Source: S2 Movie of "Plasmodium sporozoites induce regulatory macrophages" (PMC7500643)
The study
The authors expose human antigen-presenting cells, both monocyte-derived (dendritic cells, MoDCs, and macrophages) and from skin explants, to malaria sporozoites or their surface protein CSP, and test uptake and the cells' responses.

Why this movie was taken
It belongs to the uptake experiments. According to the caption, it shows MoDCs, differentiated from blood monocytes of healthy volunteers, with whole Plasmodium falciparum sporozoites in vitro. Cells were plated on poly-D-lysine-coated glass; sporozoites were added at one per cell and imaging began directly. Blue: Hoechst, cell nuclei. Red: mCherry expressed by the sporozoites. Grey: apparently brightfield (not stated for the movie). The methods say sporozoites in the video experiments were opsonized with an anti-CSP antibody; the caption does not say so for this movie. Single panel, confocal, 40x objective, 37°C, 5% CO2. The methods give 1 h of imaging; the frame interval is not stated and no clock is printed. Scale bar 50 µm.

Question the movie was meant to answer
What happens between MoDCs and sporozoites when they share a dish, and are any sporozoites taken up?

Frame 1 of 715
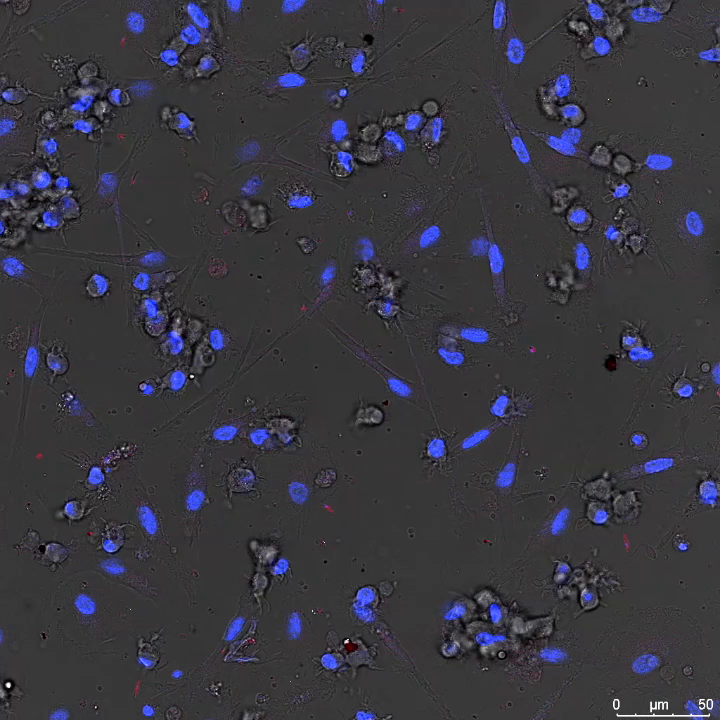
Two cell types meet in this dish: human dendritic cells, which sample their surroundings by macropinocytosis and phagocytosis, and *P. falciparum* sporozoites, the slender forms that mosquitoes deposit in skin. Sporozoites normally glide on an actin-myosin motor while shedding surface CSP, and they can traverse or invade host cells. Contact could therefore end in engulfment, active parasite entry or escape. If these parasites were opsonized with anti-CSP, Fc receptors could promote capture and the antibody could hinder gliding.

The MoDCs are already attached and heterogeneous. Many are rounded, alone or in tight clusters, with fine spikes and veils that enlarge their sampling surface; others are stretched into long spindles with oval nuclei, probably also monocyte-derived, though no lineage marker confirms this. Several mCherry-positive slivers, roughly the length of a sporozoite, lie in the open spaces between cells, so these parasites are still extracellular. Only a few are evident despite the one-to-one dose, probably because many have not settled into the focal plane.

Faint speckled signal in some cell bodies could be autofluorescence or parasite material, and dense dark-red clumps are probably debris. A signal overlapping a cell in one frame cannot separate attachment from uptake; that requires following contact, shared movement and retention.

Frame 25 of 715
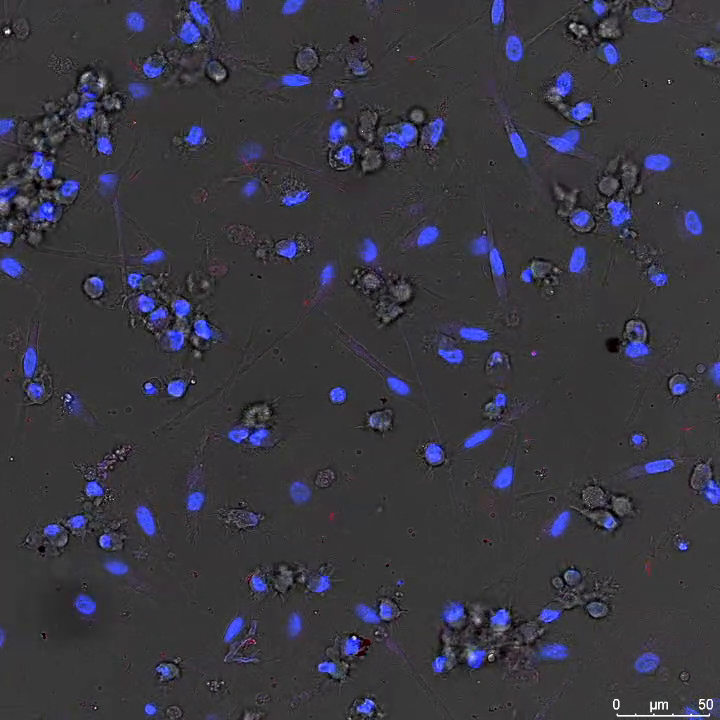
The rounded MoDCs are patrolling by fast, amoeboid crawling, which brings them into contact with neighbours and anything lying on the glass. They probably drive it with actin-rich protrusions and weak, short-lived adhesions. One left open space and settled against a spindle cell's nucleus, about 20 µm away; another pulled clear of a speckled body lacking a visible nucleus, and several regrouped into new clusters. The spindle cells hardly moved, so they are probably more firmly adherent.

The sporozoites look less consistently active. The sliver beside the spindle cell near the large cluster stayed in place throughout, so it may be attached or non-motile. Others appear or vanish in the open spaces, which could mean gliding, settling or focus change. A curved mCherry signal now borders one MoDC in a small chain, a candidate contact. No uptake is demonstrated yet, and the encounters could come mainly from MoDC movement.

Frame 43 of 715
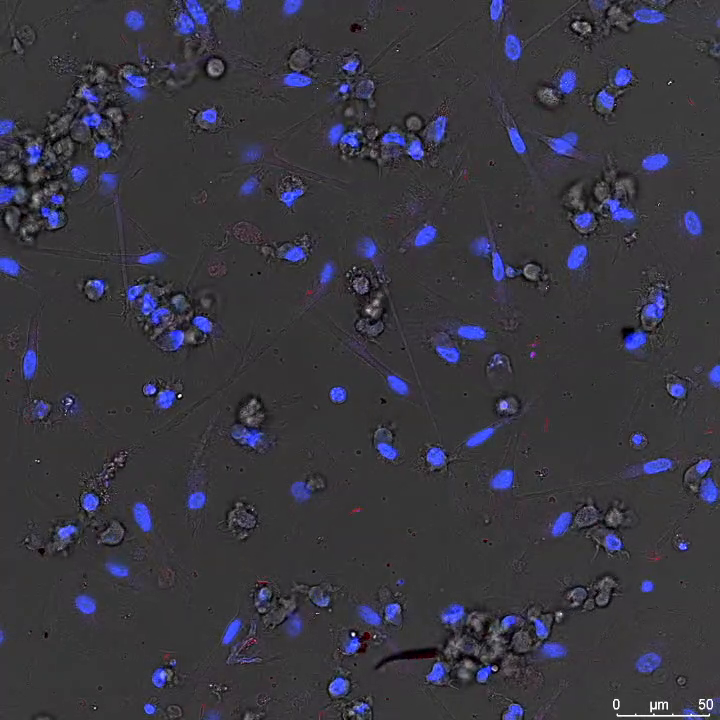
Contacts between MoDCs stay brief at the edges while the large clusters hold, so weak adhesions are probably forming and breaking continually. One MoDC touching a spindle cell's nucleus moved off to a nearby speckled body, while another crept about 14 µm to join the pair beside the dark debris. Any earlier "settling" against spindle cells may therefore be only a stop on a patrol.

Several sporozoites seem active yet stay local: the parasite near the upper-left cluster keeps its place while its shape varies, and others in open space turn or shift by up to about 13 µm. Circular gliding or waving from one attached end would fit, though drift and mistaken identity remain possible.

The MoDC in the small chain still has mCherry signal along its rim, but this could be a second parasite, and uptake is not shown. The large dark-red shard that settled beside the lower cluster is far too big for a sporozoite.

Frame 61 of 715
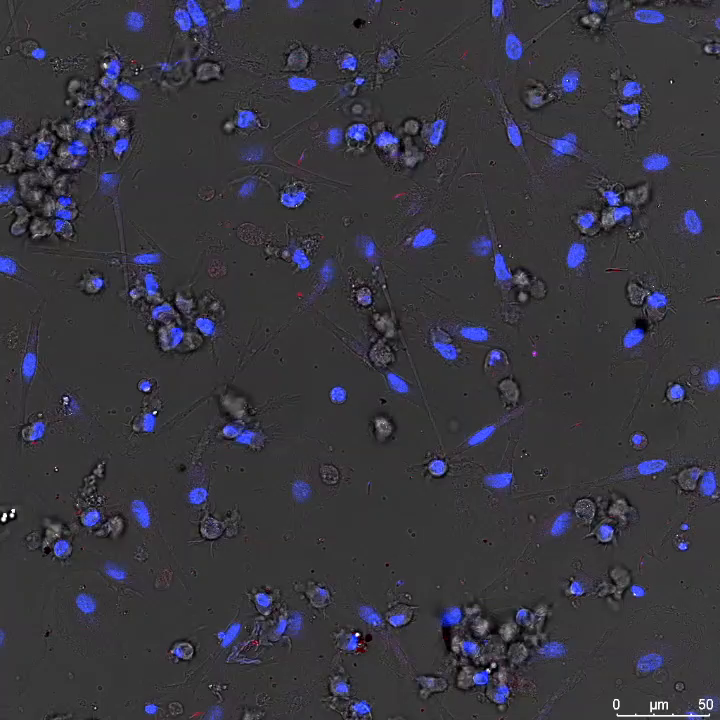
The MoDCs are still probing and tugging at what they meet, and one keeps a parasite at its edge. The rounded MoDC of the small chain carries a mCherry sliver along its outer rim through the interval; it fades after about frame 51 but is still there, dimly, at the end, and keeps pace as the cell creeps a few micrometres. Fc-receptor or other adhesive holding would explain this. The sliver stays outside the cell body's outline, so no uptake is shown.

The lower cluster keeps hold of the dark shard, which swings progressively through nearly a right angle until it lies largely against the cluster. Cells gripping one end and pulling through actin-based protrusions would explain this, although rocking or drift in the medium could contribute. Elsewhere, a rounded MoDC pair beside the mid-sized cluster separates while that cluster reshuffles and stays together, again suggesting weak, renewable adhesions.

The sporozoite beside the spindle cell remains within about 6 µm of its earlier position, while others appear in open spaces, which gliding, drift or settling could explain. New mCherry traces border two MoDCs at the left, but these are only possible contacts.

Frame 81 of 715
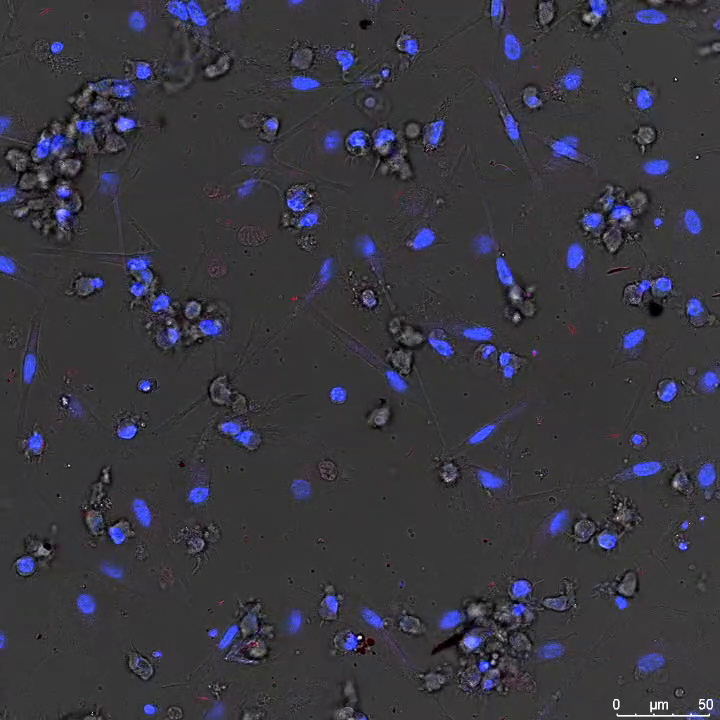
At least one sporozoite is now travelling rather than waving in place. The parasite in the gap below the two-MoDC chain advances step by step, about 20 µm in one direction, and ends just short of a small rounded nucleated cell. Gliding is possible, but if the frames span 1 h it covers only about 0.2 µm/s, a tenth of the 2 µm/s median measured for sporozoites gliding on glass (PMC9561690). Specks without mCherry drift across open space in broadly the same direction, so a slow current in the medium is the likelier carrier; cells and debris stuck to the glass would not show it. Another sporozoite beside a spindle cell barely moves, so it is probably attached.

The MoDCs keep exchanging partners. One crawls about 20 µm to pair with a MoDC above it, while two stacked cells near the upper right separate. The lower cluster's shard swings outward early and then stays there, which fits either a loosened pull or a push, and weakens the idea of steady reeling-in.

The chain MoDC holds its sliver at the rim until about frame 73. Sliver and cell then dim together, so focus loss is as likely as release. Signal lower in the same area sits on crumpled debris, does not move with the cells and is not counted as a contact.

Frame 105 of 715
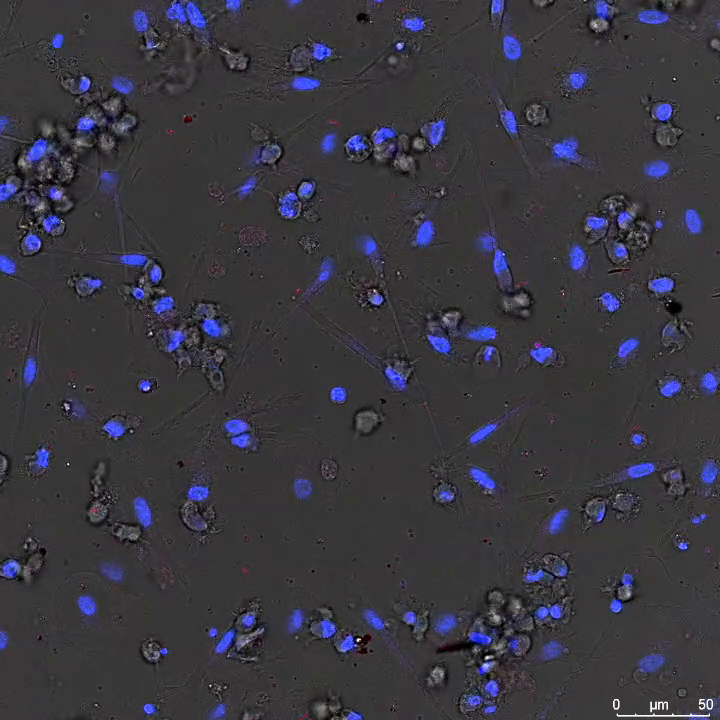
A MoDC has closed on an mCherry signal and kept hold of it, making this the clearest candidate capture so far. Right of centre, the lobed cell crawls about 18 µm to a compact spot that had been lying still on the glass, reaches it around frame 91, and then keeps it at its upper rim while spreading and continuing to shift. Fc-receptor or other adhesive capture could explain this. However, the spot is compact and carries Hoechst of its own even before contact, so it may be a rounded parasite with its DNA or a scrap of a dying cell, and attachment cannot be separated from engulfment.

The sporozoite that travelled toward the small round cell arrives and slides onto its upper edge, where it slows during the last part of the interval. That cell barely moves, so the parasite's own travel made the contact, and it could simply be lying above the cell.

Elsewhere, a MoDC leaves its partner near the speckled body and travels about 25 µm to meet a cell emerging from the lower cluster, while the partner moves in beside the speckled body. Patrol and partner exchange therefore continue alongside these contacts.

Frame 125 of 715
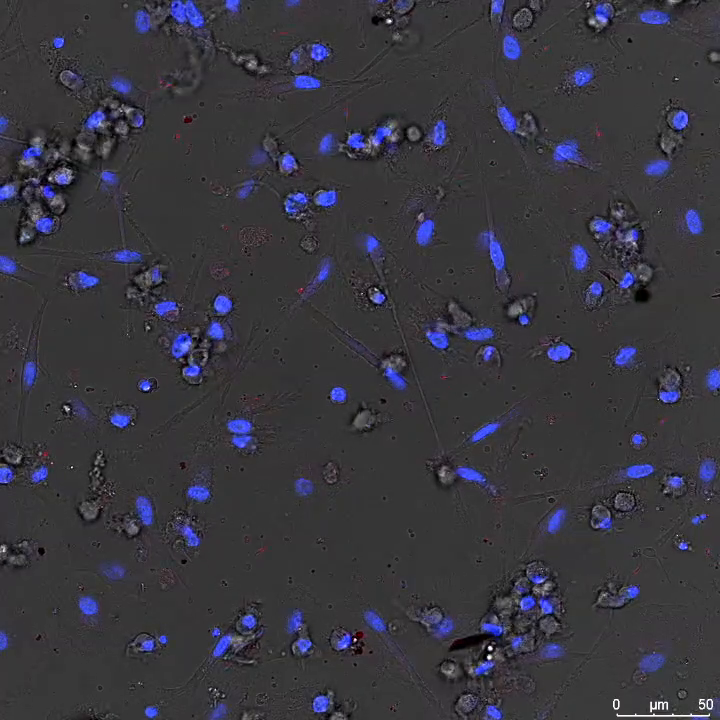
The captured mCherry signal now looks more like a parasite held at a MoDC's surface than cargo moving inward. On the lobed cell right of centre, the compact spot stays at the upper rim for most of the interval, then thins into a faint, elongated trace beside the nucleus while the cell rounds up. That shape favours a sporozoite over dying-cell debris, perhaps one seen end-on that has since tipped over. It could instead be stretching or sliding free, and uptake remains unproven.

The small round cell does not keep its parasite. The sliver lingers at its upper edge until about frame 109, then passes on and ends about 16 µm beyond, along a path that can be followed throughout. Contact here slowed the parasite without holding it.

MoDCs grip inert material too. One beside the right-hand cluster crawls toward it with the dark clump following closely for about 18 µm, which fits adhesive towing. Retention and shared movement alone therefore show capture, not parasite recognition or engulfment.

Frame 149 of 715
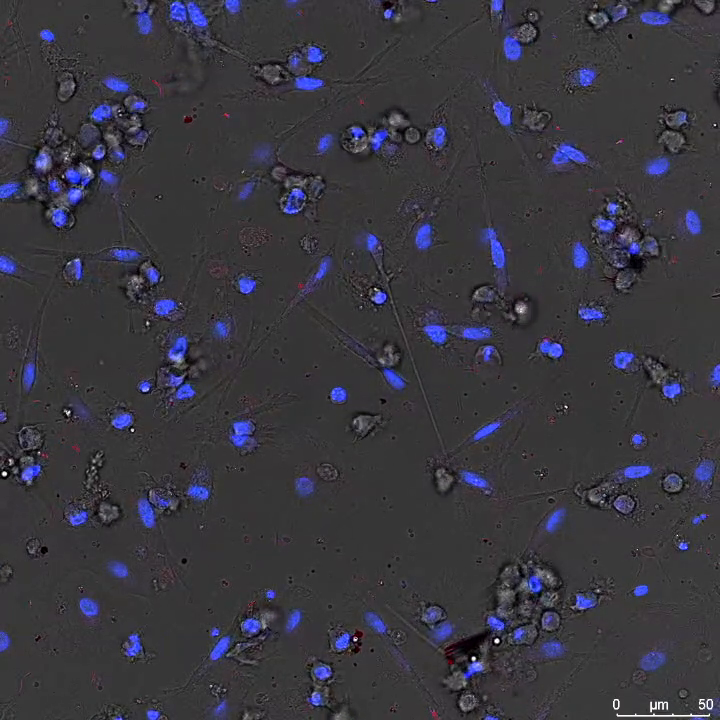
The lobed MoDC right of centre still holds its mCherry signal. The trace shortens again to a bright compact spot and stays against the cell's upper rim, a few micrometres from the nucleus, while the cell turns and rounds up beneath it. The parasite had therefore not slid free. Firm adhesion or a nearly closed phagocytic cup would both look like this, and depth is unresolved, so uptake remains unproven.

Another sporozoite travels and passes no cell. Near the large upper-left cluster, a parasite that starts just below a small piece of debris advances past it and on into open space, covering roughly 30 µm while the debris stays put. It tumbles between compact and elongated as it goes, moves far more slowly than gliding normally does, and takes the direction other free parasites and inert specks have taken so far, so drift in the medium is likelier than motor-driven gliding. The sporozoite beside the spindle cell still holds its place, as an attached parasite would.

The MoDCs keep reorganizing. One crawls down to pack against the pair below it, while another pulls about 16 µm away from the looser cluster. The right-hand cluster draws its dark clump roughly 17 µm inward until cells surround it, which supports adhesive towing of inert material.

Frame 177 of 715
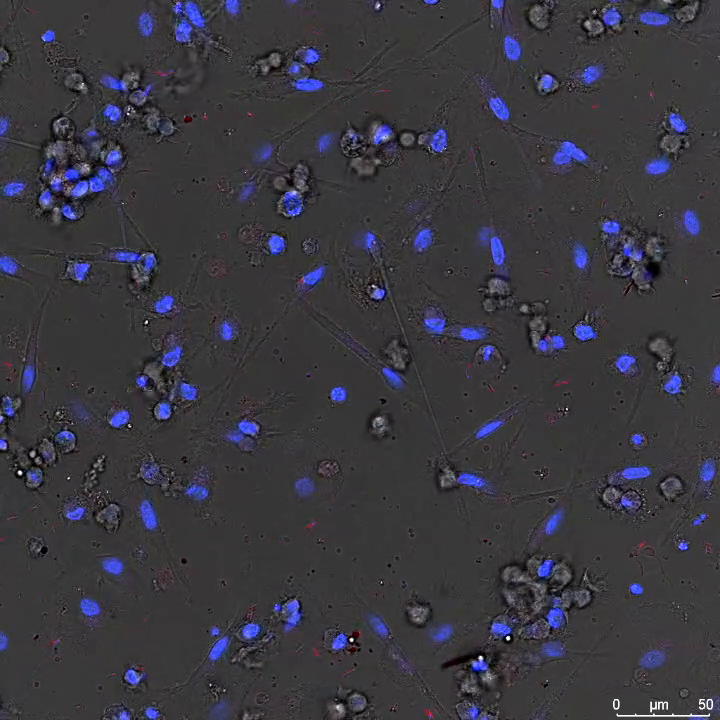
Two parasites are now pressed closely against host cells. The lobed MoDC right of centre keeps its mCherry spot throughout, ending with it nestled between two nuclear lobes. On the spindle cell left of centre, the parasite that had been sitting beside it keeps its position until the cell body shifts up to it; from about frame 167 a bright rim forms against the parasite and the nucleus comes to abut it. A membrane ruffle or early cup would explain that rim, though the parasite still shines at the end of the interval and engulfment is not shown.

MoDC clusters meanwhile behave like loose, continually renegotiated assemblies: the large upper-left cluster splits, its main mass packing into a tighter ball while several cells pull away as a separate group. Weak adhesions under opposing actin-driven traction would explain this. Another MoDC crawls steadily about 29 µm to the edge of a speckled body, which stays whole. Rounded MoDCs right of centre gather into a chain that meets the cell holding the spot. The right-hand cluster's dark clump shifts back to its outer edge, so the earlier encirclement was not lasting enclosure.

More mCherry slivers now lie between cells, probably because sporozoites have settled into focus or drifted in.

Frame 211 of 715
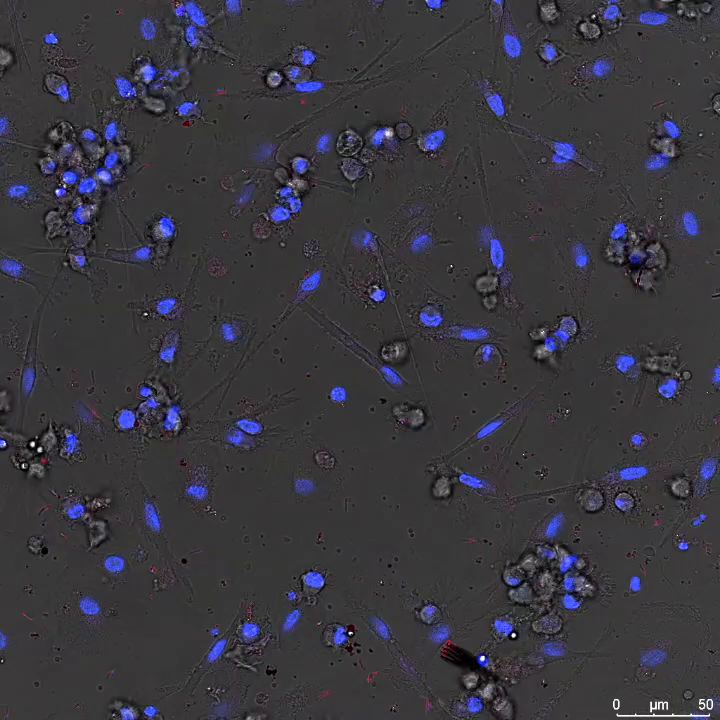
A spindle cell may have taken up its parasite. At the start of the interval its cell body presses onto the mCherry spot it had adjoined; within about six frames (roughly 30 s if the movie spans 1 h) the spot dims and is gone, while that end of the cell rounds into a bright, spiky bulge over the same place. Engulfment would explain this, with the parasite then out of the plane or its mCherry lost, but lysis or burial beneath the cell would look similar. The cell later resumes its spindle shape with no bright spot returning. It is not one of the rounded MoDCs, and its lineage is unknown.

The MoDCs are pulling their loose groupings into tighter ones, as cell-cell adhesion and contractile crawling would. The chain left of centre compacts, and the chain right of centre shortens into a knot; the MoDC holding the mCherry spot is drawn into it and its spot is out of sight from about frame 181, so its fate is open. The large upper-left cluster loosens instead, sending cells downward to a lone MoDC.

The MoDC beside the speckled body crawls on about 15 µm, leaving it whole. A mCherry sliver appears beside a faint nucleus at the left and another signal within the small group below it; both are only candidate contacts.

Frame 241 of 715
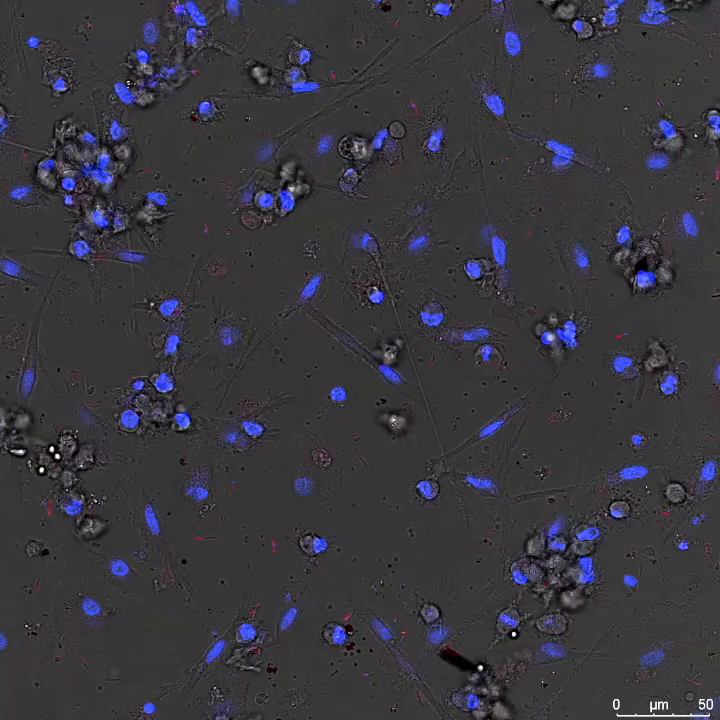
The MoDCs keep travelling and regrouping, while the parasites turn up beside them without being visibly drawn inward. Low in the field, a lone MoDC crawls steadily about 20 µm into open space, so its migration does not need a neighbour to pull on. Near the upper-left cluster, the lone MoDC climbs off the spindle cell as cells from the cluster's lower part reach sideways to meet it. The compact cluster left of centre loosens into more separate, rounded cells, again suggesting renewable adhesions. In the right-hand cluster, the dark clump is back among the cells, so handling of inert material is reversible too.

The sliver beside the faint nucleus at the left is no longer evident, nor is mCherry in the small group below, so neither candidate contact was visibly retained. New slivers border a rounded MoDC and spindle cell below the upper-left cluster, and two MoDCs low in the field. Gliding, settling or focus could have brought them there; uptake remains unproven.

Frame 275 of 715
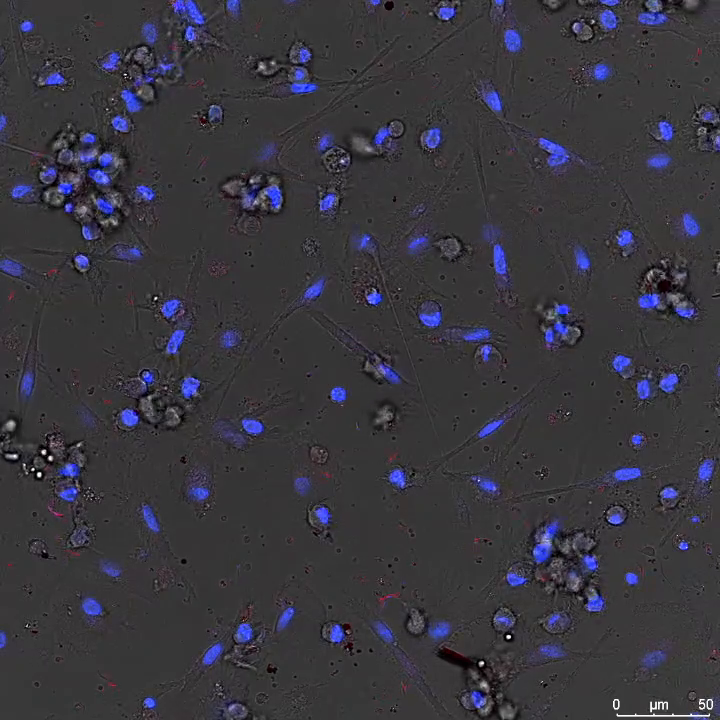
The MoDC that had captured a parasite right of centre probably still has it. Inside the knot of cells, a compact mCherry spot comes back into view around frame 263 and stays to the end of the interval, now tucked under the lower edge of the same nucleus it sat beside before it went out of sight. The nucleus can be followed across the gap but the spot cannot, so a second parasite is possible. Rotation of the cell, or movement of the parasite around or within it, would explain the change of side.

The MoDCs are also turning from clinging to one another to gripping the glass, and back. In that group, a raised cell comes into focus, shows its nucleus and spreads with spiky edges, as expected if it climbed down and attached. The upper-left cluster does the reverse, drawing its lower outgrowth back into a rounder ball. The right-hand cluster shifts roughly 16 µm with its dark clump while one MoDC stays behind, further support for adhesive towing of inert material.

A sporozoite below the cells at the left edge is now clearly curved near its former position, which fits local bending or circling. A MoDC leaves a spindle cell's tip and crawls about 18 µm, ending just below a newly visible sliver: a near-encounter, with no capture shown.

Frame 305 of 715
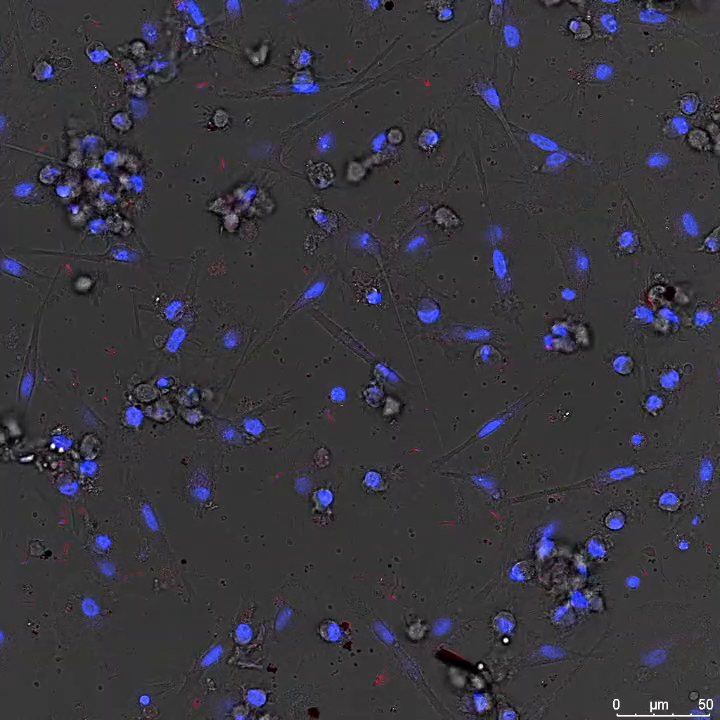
The strongest candidate for capture is in the small cluster right of centre. A compact mCherry signal stays at its lower edge throughout, against one nucleus, even as the MoDCs reshuffle and one peels away about 9 µm. This is probably the spot that the same MoDC closed on around frame 91, so the hold may already have lasted over 200 frames (about 18 min if the movie spans 1 h). Adhesive or Fc-receptor holding would explain it. By the end the signal overlaps Hoechst, partly its own, and it could lie above, below or beside the nucleus, so uptake remains unproven.

The near-encounter went the other way: the MoDC just below a sliver crawls steadily about 13 µm aside, and the sliver is no longer seen there. Proximity alone evidently does not trigger pursuit or capture.

Below a spindle cell's tail, an apparent sporozoite keeps turning within roughly 10 µm, consistent with circling or tethered flexing, and no MoDC takes it.

MoDC adhesion keeps switching. At the edge of the lower-right cluster a nucleated cell emerges into focus, probably climbing down to the glass, while the MoDC below the upper-left cluster leaves its spindle cell, rounds up and loses its nucleus from focus, as if lifting off.

